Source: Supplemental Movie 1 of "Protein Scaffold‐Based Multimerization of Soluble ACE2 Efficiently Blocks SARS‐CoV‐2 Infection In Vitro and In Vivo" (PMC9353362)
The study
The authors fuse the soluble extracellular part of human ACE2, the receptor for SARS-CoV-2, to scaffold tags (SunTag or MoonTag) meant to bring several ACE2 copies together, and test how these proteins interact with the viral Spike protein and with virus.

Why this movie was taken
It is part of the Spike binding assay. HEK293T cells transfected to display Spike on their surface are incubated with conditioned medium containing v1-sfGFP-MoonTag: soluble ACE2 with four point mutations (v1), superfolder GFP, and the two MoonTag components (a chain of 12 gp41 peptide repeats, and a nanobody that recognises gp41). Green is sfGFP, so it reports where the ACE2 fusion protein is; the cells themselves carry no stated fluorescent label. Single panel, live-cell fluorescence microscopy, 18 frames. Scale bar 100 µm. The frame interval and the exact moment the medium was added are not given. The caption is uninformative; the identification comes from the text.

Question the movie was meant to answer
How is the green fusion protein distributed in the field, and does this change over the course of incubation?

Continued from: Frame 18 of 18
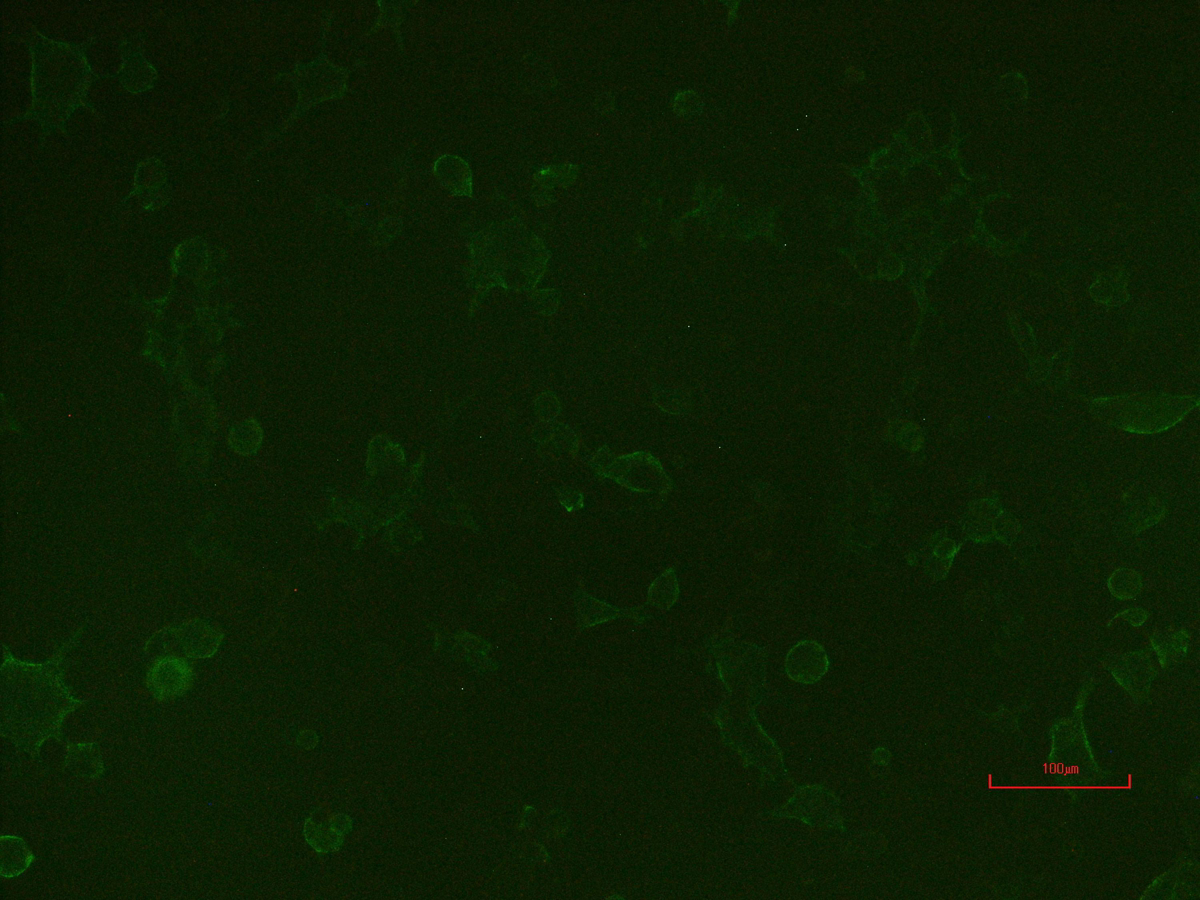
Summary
HEK293T cells displaying Spike offer binding sites for soluble ACE2. v1-sfGFP-MoonTag diffuses in the medium until it is captured, and its gp41-repeat scaffold should let several ACE2 heads grip neighbouring Spikes, slowing release. In other work, dimeric ACE2 binds Spike much more strongly than the monomer (PMC11459207). The frame interval is unknown, so times are frame numbers; frame 15 repeats frame 14.

At frame 1, sfGFP shows only a haze with faint smudges. Between frames 2 and 5, a wedge-shaped cell gains a rim, other cells emerge as weak discs and arcs, and most cells gain signal. By frame 8 many cells carry rings, and by frames 10–11 the protein also outlines spread cells and their thin processes, while the wedge-shaped cell rounds up. From frames 11 to 18 the layout holds, but nearly every cell keeps brightening, by about a third on average, as the haze falls. The gain slows without stopping: about 15% from frame 11 to 14, 11% from 14 to 17, and 2–3% in the last step. Filling Spike, dwindling free ligand or bleaching could each slow it. Focus probably sharpened part of the picture, especially between frames 6 and 7, but signal summed over whole cells also rises.

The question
The distribution does change: the fusion protein goes from no clear cell association at frame 1 to cell edges by frame 5 and outlines of many rounded and spread cells by frame 11. It then continues to accumulate on these cells through frame 18, when their excess over the haze is roughly seven times that in frame 1. Rims around dimmer interiors and outlined processes indicate mainly surface localisation.

The direction of change is secure, because cells brighten while the space between them dims and display gain stays constant. The binding rate is not, because the interval, bleaching and focus are uncontrolled, and the darker haze does not establish ligand depletion. Capture by Spike is the likely cause, but no Spike-negative cells are shown. Nor can the movie show that MoonTag improves binding, because it includes no monomeric ACE2.

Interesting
1. Several cells hold sfGFP as crescents or bright edge patches that appear by about frames 8–10 and last to frame 18, brightening in place. Cross-linked Spike could gather there, since ACE2 can link Spike into oligomers (PMC11459207), but membrane folds or cell contacts could do the same. The unevenness is fairly certain, its cause is not. Co-imaging a neutral membrane dye and tagged Spike, with monomeric ACE2 for comparison, would separate these.

2. Cells differ strongly in brightness, and some become visible before others. Variable Spike expression is likely, though cell height and focus contribute. Plotting bound sfGFP against Spike level per cell, using an antibody that does not compete with ACE2, would test this.

3. Round cells keep rims about twice as bright as their middles while total signal rises, so bound complexes may largely resist uptake, which would matter for a decoy. My confidence is low: small dots become visible just inside one spread cell's margin and could be folds or endosomes, and acidity weakens GFP. Confocal imaging with an acid-tolerant tag, followed by a surface-stripping wash, would reveal an internal pool.

